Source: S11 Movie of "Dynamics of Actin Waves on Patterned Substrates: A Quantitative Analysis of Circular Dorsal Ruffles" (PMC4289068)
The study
The authors film circular dorsal ruffles (CDRs), actin-based, often ring-like ruffles on the upper surface of cells, in mouse NIH 3T3 fibroblasts. They measure how the ruffle fronts behave on naturally shaped cells and on cells forced into a disk shape, and compare this with models of actin waves.

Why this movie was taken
It is an example from the data set used to analyse wavefront motion on naturally shaped cells. The cells appear to be the NIH 3T3 X2 variant, in which more cells form CDRs, kept in serum-containing medium without added PDGF, at 37°C. It is a single phase contrast view with no fluorescent marker; in a separate comparison the authors found that dark (minimum) phase contrast intensity at CDRs corresponds to high actin. The printed clock runs from 0.0 to 6.9 min over 139 frames, about 3 s apart. Scale bar 25 µm.

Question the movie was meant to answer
How do the position, shape and speed of a ruffle front change over time, and do they depend on where the front is on the cell?

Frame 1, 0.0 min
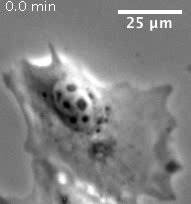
This NIH 3T3 fibroblast has a thick cell body, where the nucleus with its dense nucleoli sits, and a thin lamella spread away from it. The lamella's edge curves inward between pointed corners, probably where adhesions anchor it against contractile tension. Another cell appears to lie against its lower flank.

A circular dorsal ruffle forms when actin under the upper membrane polymerises, largely through Rac, WAVE and Arp2/3 in other work, and lifts the membrane into a ridge. The ridge travels because filaments assemble ahead and disassemble behind, so it behaves like a wave in an excitable or bistable medium rather than a moving object. Such ruffles have been linked to macropinocytosis and receptor internalisation. The X2 cells make them without added PDGF, and the experiment asks how the front's speed and shape depend on its place in the cell.

The cell has probably just begun a ruffle: beside the nucleus, at the base of the lamella, lies a dark, ragged patch about 10 µm wide with a paler spot inside, consistent with dense actin starting to open into a ring. A collapsing ruffle or clustered organelles would look similar in one frame; outward spread would settle it. The rest of the lamella is still smooth, with no front crossing it.

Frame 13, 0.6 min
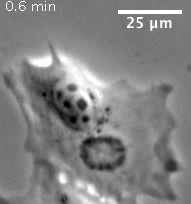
The dark patch was a nascent ruffle: it has opened into a closed ring about 17 by 13 µm, and this outward spread rules out a collapsing ruffle or clustered organelles. Actin is probably assembling at the outer side of the rim while older filaments behind it disassemble, since the interior has paled back toward the grey of resting lamella. That leaves a narrow band of dense actin, as expected if the membrane behind the front is temporarily less excitable.

The ring closed unevenly. The arc facing the nucleus became continuous early, while the opposite side stayed broken until about 0.5 min. The rim is still beaded, perhaps from uneven actin clusters or membrane folds.

Speed already depends on direction: the sides and the arc away from the nucleus advanced roughly 3–4 µm (about 6 µm/min), but the nuclear-facing arc only 1–2 µm. The thick cell body probably hinders the wave there. The cell's outline barely moved, so the wave is travelling within a nearly stationary lamella.

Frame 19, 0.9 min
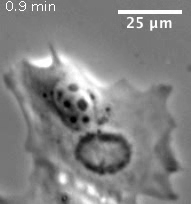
The ruffle is still expanding as a closed actin wave, growing from about 17 by 13 µm to 22 by 16 µm while the interior stays close to resting lamella grey. Assembly at the front and loss behind it therefore seem to keep pace.

The ring's beads have merged into a smoother band, and an inward streak on the side facing the free lamella has faded. This probably reflects neighbouring actin clusters joining, with lagging filaments or folds being cleared. A small spur still trails inside the arc away from the nucleus.

The two ends of the oval advance about 2 µm (roughly 7 µm/min), and the other two arcs about 1.5 µm. The nuclear-facing arc now matches the opposite one, which weakens my earlier idea that the cell body was slowing it. That arc is densest and has just reached a perinuclear granule, which stays put, so the wave is not visibly pushing it. At the far lamella edge, a dark corner has spread along the margin, probably a separate peripheral ruffle.

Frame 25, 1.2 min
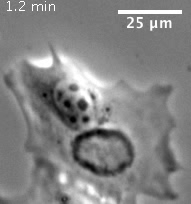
The ruffle is still spreading as a closed wave, now about 24 by 18 µm, but its front slows on some sides only. The two ends each gain a little over 1 µm (roughly 4 µm/min, down from about 7), and the arc facing away from the nucleus only about 0.2–0.7 µm. The nuclear-facing arc instead keeps about 4–6 µm/min and is fastest on its stretch toward open lamella. The nuclear side is therefore no longer the slow one, which further weakens the idea that the cell body holds the wave back. Slowing on just some sides argues against a shortage felt equally everywhere, such as a well-mixed actin pool or uniform membrane tension, and favours local differences, though phase contrast cannot identify them.

On the nuclear-facing arc, a pale break beside the perinuclear granule filled in, and the lagging stretch next to it caught up, giving one smooth front. The granule is now merged with the rim, so the wave has probably reached over it without carrying it along. The trailing spur inside the opposite arc has largely faded, consistent with continued disassembly behind the front, although that arc remains beaded. The lamella margin is nearly unchanged.

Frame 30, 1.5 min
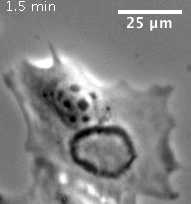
The ruffle keeps spreading as a closed wave, now about 26 by 20 µm, and the nuclear-facing arc now leads. It gains a little over 1 µm (about 5 µm/min), whereas the two ends slow further to roughly 0.3–0.8 µm and the arc facing away from the nucleus gains about 0.5–1 µm. The slowing at the ends has therefore not levelled off, and there is no sign that the cell body is holding the wave back. The granule caught in the nuclear-facing arc stays in place as the front moves beyond it, leaving it nearer the inner side of the band; this supports a wave of assembly passing over it rather than a ridge sweeping material along.

The front is becoming angular. At the end facing the free lamella, a small point forms where two straighter stretches meet, probably because local speeds differ or a membrane fold is pinned there. Across from the nucleus, the rim is less beaded but uneven in thickness, and a thin trailing streak stretches inward and then fades, consistent with delayed filament loss. The cell margin is essentially unchanged.

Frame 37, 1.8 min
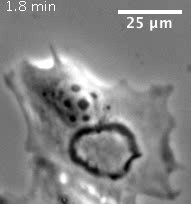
The ruffle front now moves unevenly, so the wave is no longer a smoothly expanding oval. The point facing the free lamella has sharpened into a cusp, its tip advancing nearly 2 µm (about 6 µm/min), while the flank on its side away from the nucleus stalls and bends inward. In a simple curvature-dependent wave, a forward point should slow and its concave flank catch up. A persistent cusp therefore suggests that the flank is locally less excitable or pinned, or that the tip is a membrane fold drawn outward; phase contrast cannot distinguish these.

On the nuclear-facing arc, the stretch toward open lamella gains about 1 µm and bulges, but the part beside the nucleus hardly moves. The stationary granule sits at the inner edge where they meet. My earlier dismissal of cell-body hindrance was too general: a local effect remains possible.

The arc away from the nucleus gains only about 0.5 µm or less, and small trailing teeth suggest patchy actin clearance.

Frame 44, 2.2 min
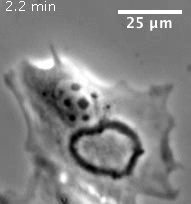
The ruffle is now spreading mainly toward the free lamella and has stalled or begun to reverse elsewhere. The concave flank beside the cusp advances roughly 2 µm (about 5–6 µm/min) and straightens, while the cusp tip gains only about 1 µm and becomes blunter. This corrects my emphasis on a persistent cusp: the flank's stall was temporary, and its catching up fits a curvature-dependent wave, although release of a pinned membrane fold would look similar.

The nuclear-facing arc develops a step at the granule. The side toward open lamella advances by about 1 µm, whereas the stretch beside the nucleus slips inward by under 1 µm, strengthening the case for a local barrier or low excitability there. The arc away from the nucleus gives the first clear reversal: its middle moves inward by about 0.5–0.9 µm, while the end farthest from the free lamella stops. The front is therefore turning back on two opposite sides, so cell-body thickness alone is probably not the explanation. In other work, such ruffles usually reverse as they approach either the nucleus or the cell edge [PMC5481797]. On the arc away from the nucleus, the trailing teeth resolve into a smoother band, consistent with actin loss behind it.

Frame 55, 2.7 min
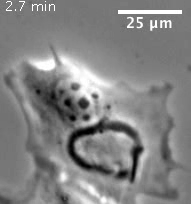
The ruffle stops being a closed wave: its rim breaks in the arc facing away from the nucleus. That arc keeps slipping inward, by up to about 1 µm, and thins. From about 2.5 min it opens, leaving a short dense fragment separated from both the remaining arc and the flank beside the cusp. Actin loss has probably outpaced assembly there, so the stalled front could not sustain itself; a membrane fold flattening or tearing free of the ridge would look similar.

The flank meanwhile becomes a thin, straight, dense bar whose free end sweeps roughly 2 µm outward, while the cusp stays fixed, so it seems to pivot about that point. Tension along a fold could straighten it this way. In excitable media, broken wave ends may curl into spirals, but none is visible yet.

The nuclear-facing step smooths as the band clears the stationary granule, while the stretch toward open lamella stalls and pales, probably losing actin. The end farthest from the free lamella creeps outward by under 1 µm, so its stop was not final.

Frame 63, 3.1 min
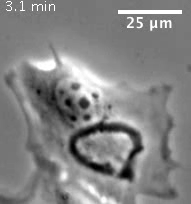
The ruffle seems to be turning from spreading to retreating, although not everywhere at once. Its flank beside the cusp reverses: after about 2.8 min the straight bar bends inward by roughly 2 µm at its middle and pales there, while both ends stay nearly fixed. This could be a wave front retreating between two pinned points or a fold relaxing after losing tension. The end farthest from the free lamella also slips inward by about 0.5–1 µm, so its earlier creep did not last. Only the shoulder beside the cusp still advances, by roughly 0.5 µm.

The rim partly repairs itself: the detached fragment fuses with the flank's outer end into a dense triangular patch, probably pooling their actin or folding membrane together. A narrow break remains on its other side, where the facing arc thickens and its end develops an inward knob. That is too little to call a spiral. The nuclear-facing stretch toward open lamella darkens again, so the actin loss I suggested there was temporary.

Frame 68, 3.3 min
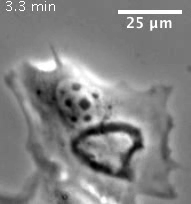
The ruffle is now retreating over about half its circumference while its rim heals into a closed ring. The break facing away from the nucleus fills in by about 3.3 min as the dense triangular patch joins the facing arc, though the bridge stays paler than the rest. The patch then pales, so its actin or folded membrane is probably disassembling or spreading into the bridge.

The flank beside the cusp bows inward by another 1–1.5 µm, and the end farthest from the free lamella moves in by almost 1 µm. At roughly 3–6 µm/min, this resembles the earlier outward speed, which fits a wave reversing direction better than a ridge simply fading in place. A contracting membrane fold remains possible. The retreating sides have ragged inner edges, and the earlier knob blends into them, suggesting that new actin is assembling patchily on the inner side.

Reversal remains local: the cusp and most of the nuclear-facing arc nearly hold their positions, and the shoulder beside the cusp still advances by up to about 1 µm. Closure of the gap also makes a spiral from those broken ends unlikely.

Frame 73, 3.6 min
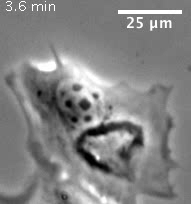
The ruffle is reopening while the retreat spreads, so its healing was brief. The corner where the triangular patch had joined the flank and the arc away from the nucleus fades to a faint outline, probably because actin disassembles there without replacement, although a flattening fold would look similar. The flank's inner part draws about 2 µm further inward as a dense, ragged knob, while its link to the still-fixed cusp thins and pales. These new free ends mean I ruled out a spiral too soon, but none has curled yet.

The end farthest from the free lamella moves inward by about 1.7–1.9 µm (roughly 7 µm/min), as fast as the early spread, so reversal there is sustained and accelerating. The arc away from the nucleus follows by about 0.7 µm, and the neighbouring nuclear-facing stretch slips inward slightly. The granule caught earlier still sits at the inner side of that band, while a second perinuclear granule marks its outer edge. The shoulder beside the cusp still advances by roughly 1 µm, so spread and retreat coexist on one rim. The remaining arc away from the nucleus condenses into a darker, smoother band, probably with more actin or a taller fold; the bright spot along its inner side may be only phase halo.

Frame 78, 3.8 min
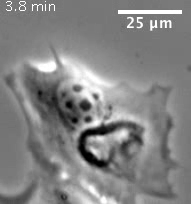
The ruffle is now collapsing as an open horseshoe rather than a closed ring. The end farthest from the free lamella moves inward by about 1 µm (roughly 4 µm/min), and the arc away from the nucleus follows, while both stay dense. Actin is therefore probably still being assembled as this part retreats, rather than simply fading in place.

That arc also shortens by about 2 µm at its free end, where a thin, fainter streak grows into the interior. This is the first inward hook there, as an early spiral would make, but a buckling membrane fold or a weak new front would look similar.

Toward the free lamella, the cusp and the neighbouring nuclear-facing shoulder pale, so the cusp is losing its dense actin or its fold is flattening. The knob fades into a ragged arc curving up to the cusp's inner side, around a paler patch. The nuclear-facing arc beside the granule barely moves, so retreat remains uneven.

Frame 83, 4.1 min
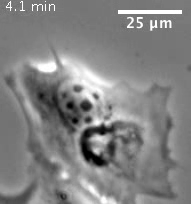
The ruffle is abandoning its lamella-facing half and reorganising into a smaller, nearly closed ring of about 14 by 16 µm. The nuclear-facing arc fades from its lamella end back to just past the perinuclear granules, leaving a faint outline where the dense band had been. Roughly 10 µm of rim pales in about 15 s without moving much, so actin is probably disassembling there without replacement rather than retreating as a wave. The cusp and ragged inner arc also break up; tiny bright spots among their remains could be small vesicles or membrane folds, and one of them is already round by about 4.1 min.

Meanwhile, the inward hook thickens and darkens in place into a dense bar, almost bridging the two arcs. Its stationary growth argues against the early spiral I suggested and favours new actin assembly or a rising fold across the interior.

The end farthest from the lamella still retreats by nearly 1 µm. The nuclear-facing band now thins between two granules, one at its inner edge and one at its outer edge; neither has been carried with the front, consistent with assembly passing over them.

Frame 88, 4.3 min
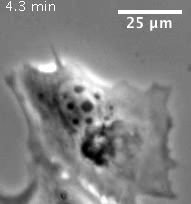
The ruffle's remaining ring is now filling in from the inside. Its pale interior shrinks from roughly 8–9 µm to 4–5 µm across in about 15 s, while the end farthest from the free lamella shifts inward by only about 0.5 µm and the arc away from the nucleus by less than 1 µm. The inner margin therefore moves by about 2 µm or more (8 µm/min or faster), outrunning earlier fronts and broadening the band. Actin is probably assembling inward faster than it is lost outside, although ruffle membrane folding over the opening would look similar.

The nuclear-facing arc instead pales and breaks up, exposing the two perinuclear granules as a short dark stalk. The cross-interior bar broadens and joins the arc away from the nucleus, completing a dense crescent. Such closure forms macropinosomes in other work [PMC5481797]. The abandoned lamella-facing half keeps fading, yet one of its bright spots persists and drifts about 1.5–2 µm toward the nucleus, so it outlasts the ridge around it and may already be a vesicle.

Beside the nucleus, the lamella margin begins to push outward by about 0.5 µm where it had curved inward, probably by new actin assembly at the edge.

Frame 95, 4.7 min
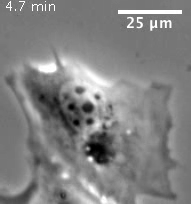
The ruffle finishes closing inward: its ring has become a solid dense patch, with a core about 10 µm wide and a greyer fringe toward the nucleus. The last pale opening breaks into small gaps and fills by about 4.6 min, so the collapsing fronts have probably met and pooled their actin and folded membrane. The end farthest from the free lamella meanwhile retreats by about 1.5 µm (roughly 4 µm/min), so inward motion continues there.

Two new round bright spots, about 1.5 µm wide, appear: one inside that retreating end and one on the outer edge of the arc away from the nucleus. The first stays put while the dense edge withdraws to it. The lone spot in the abandoned lamella-facing area becomes round and much brighter, and drifts about 0.7 µm further. They look like macropinosomes, which would fit ring closure; without a fluid tracer, blebs or rounded folds remain possible.

The dark stalk toward the nucleus separates into its two granules as the band around them fades. The lamella margin beside the nucleus advances by about another 1 µm, partly filling its inward curve.

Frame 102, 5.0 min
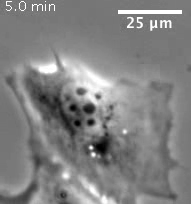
The merged ruffle is now dissolving while the round spots beside it persist. Its dense core shrinks from about 10 to 5–6 µm. The part away from the nucleus first separates behind a paler gap, then fades to grey almost in place, and the fringe toward the nucleus clears, leaving the perinuclear granules exposed. Actin is probably disassembling with little replacement once the fronts have met, although flattening of the folded membrane would look similar.

The round spots sharpen and move toward the cell centre. The one in the abandoned lamella continues its drift by about 1.5 µm at a steady pace (about 5 µm/min), and the pair at the core's edge moves about 1.5–2 µm. Rounding and directed movement outside any ruffle band strengthen the case for macropinosomes, perhaps carried by microtubule motors or retrograde actin flow. The pair could instead be drawn along by the shrinking core. One or two fainter spots also emerge where the core has thinned, possibly smaller vesicles.

The lamella margin beside the nucleus advances by about another 1 µm while the core shrinks. Actin freed from the ruffle could feed this protrusion, but that is a guess.

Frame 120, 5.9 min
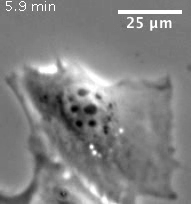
The ruffle has now finished: its remaining dense core fades almost where it stands, paling strongly by 5.2 min and merging with the surrounding grey by about 5.3 min. Actin has probably disassembled without replacement, letting the membrane flatten. No new front starts from this spot in the next half minute or so, which fits a refractory membrane, though lack of a fresh trigger would look the same.

The round spots outlast the core, along with a smaller third one beside the pair, so they are not part of the actin ridge; this strengthens the case for macropinosomes over transient folds. The lone spot continues toward the nucleus but slows to about 1.5 µm/min. The pair shifts by less than 1 µm, little more than the nucleus drifts, so its earlier movement was probably due to the shrinking core rather than motors.

Beside the nucleus, two dark granules draw together. The lamella margin there advances by about another 1–1.5 µm until roughly 5.6 min, nearly straightening its inward curve, probably by edge actin assembly. At the far lamella corner, the broad dark patch narrows into a dense edge, probably a peripheral ruffle folding.

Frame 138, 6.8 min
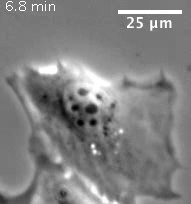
The cell is back to a resting lamella where the ruffle stood: no new front appears in about 1.5 min since the core vanished. That still fits refractory membrane or a missing trigger.

The lamella margin beside the nucleus stops advancing and partly turns back. Its wavy edge becomes a smooth, dense concave arc between two dark points by about 6.5 min, its middle pulling in by roughly 1–1.5 µm. The far corner thickens into a triangular patch and its spike lengthens, while the adjoining far margin still advances by about 1–2 µm. This probably reflects a collapsing peripheral ruffle plus actomyosin tension between adhesions, though neither is labelled.

The brightest round spots persist almost in place, so the lone one's approach to the nucleus has stopped; a smaller neighbour fades, and faint spots between them shift without clear direction. Lasting macropinosomes remain the best reading, but sustained transport is not supported. The perinuclear granules I described as drawing together separate slightly again into a short string, so their approach was partly reversed.

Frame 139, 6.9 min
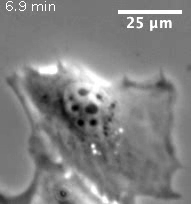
The cell does not visibly change over these last few seconds. The lamella where the ruffle stood stays smooth, so the quiet period now lasts about 1.6 min. This shows that the cell did not restart a wave there before the movie ended, but it cannot separate refractory membrane from a missing trigger.

The bright round spots remain in place: the pair is fixed, and the lone one shifts by less than 0.5 µm, too little to count as renewed transport. Their persistence after the actin ridge has gone still favours macropinosomes, although uptake was never labelled. The concave margin between its two dark points also holds its shape, though a few seconds are too short to show a stable balance between edge tension and adhesion.

Over its life of roughly 5 min, the ruffle spread, stalled and reversed at different times around its rim, so front speed depended on local conditions as well as on time, with no simple slowing toward the nucleus.

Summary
A circular dorsal ruffle is a band of dense actin that travels as filaments assemble on one side and disassemble on the other. Here phase contrast darkness stands in for actin. In this fibroblast, a patch about 10 µm wide beside the nucleus opened into a closed ring by 0.6 min and spread to roughly 28 by 22 µm by 1.8 min, leaving near-resting lamella inside. It then lost symmetry: a cusp formed toward the free lamella, the arc away from the nucleus began to slip inward at about 1.8–2.2 min, and the rim broke there at about 2.5 min. Retreat spread to other sides near 3 min, and the rim healed briefly at about 3.3 min before reopening. By 4.1 min the lamella-facing half had faded almost in place, while the rest closed inward to a solid patch by about 4.6 min. That patch faded by 5.3 min, leaving persistent bright spots that are probably macropinosomes. Between about 4.2 and 5.6 min the lamella margin beside the nucleus pushed out by about 3.5 µm. No new ruffle arose by 6.9 min, either because the membrane was refractory or because no trigger came.

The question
The movie answers this partly. The front's position, shape and speed changed with time, and speed differed around the rim from early on. The two ends moved outward at about 6–7 µm/min until 0.9 min, then slowed to about 4 µm/min by 1.2 min and less by 1.5 min. The nuclear-facing arc instead held about 4–6 µm/min from 0.9 to 1.5 min, while the arc away from the nucleus was slowest and reversed first. Retreat at 3.1–3.8 min ran at about 3–7 µm/min, fastest at the end farthest from the free lamella (about 7 µm/min near 3.6 min), while the shoulder beside the cusp still advanced. A simple rule of slowing toward the nucleus therefore fails here. In other work such fronts usually reverse near either the nucleus or the cell edge [PMC5481797], which could fit the different sides. One ruffle cannot separate location from age, curvature or chance.

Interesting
1. The ruffle's final core (4.7 min) lay within about 1 µm of its birthplace (0.0 min), despite uneven retreat. Centripetal contraction is usual for these ruffles [PMC5481797], so geometry alone may explain it, but a lasting local activator is possible. Confidence in an activator is low. Mapping birth and closure sites across many ruffles, with a PIP3 or Rac reporter, would test this.

2. A round phase-bright spot formed at about 4.1 min in the half that was fading without closing, and a pair followed at the closing ring by about 4.6 min; all outlasted the ruffle by over 1.5 min. Similar spots remain after ruffle collapse in two other cells of this study. They are probably macropinosomes, so even the abandoned half may have taken up fluid, perhaps through a small local fold. Confidence is moderate. Fluorescent dextran with an actin marker would test uptake.

3. The lamella margin advanced just as the ruffle collapsed, and the nucleus drifted 3–4 µm toward the lamella, mostly between 3.3 and 5.5 min. It had earlier shifted almost 1 µm away from the expanding ring. Actin freed by the ruffle might feed the margin, and changing cortical tension might move the nucleus, or the cell may simply be migrating, since its rear flank also followed by 1–2 µm. The movements are clear, but their link to the ruffle is a guess. Tracking margins and nuclei in cells with and without ruffles, plus myosin inhibition, would test it.

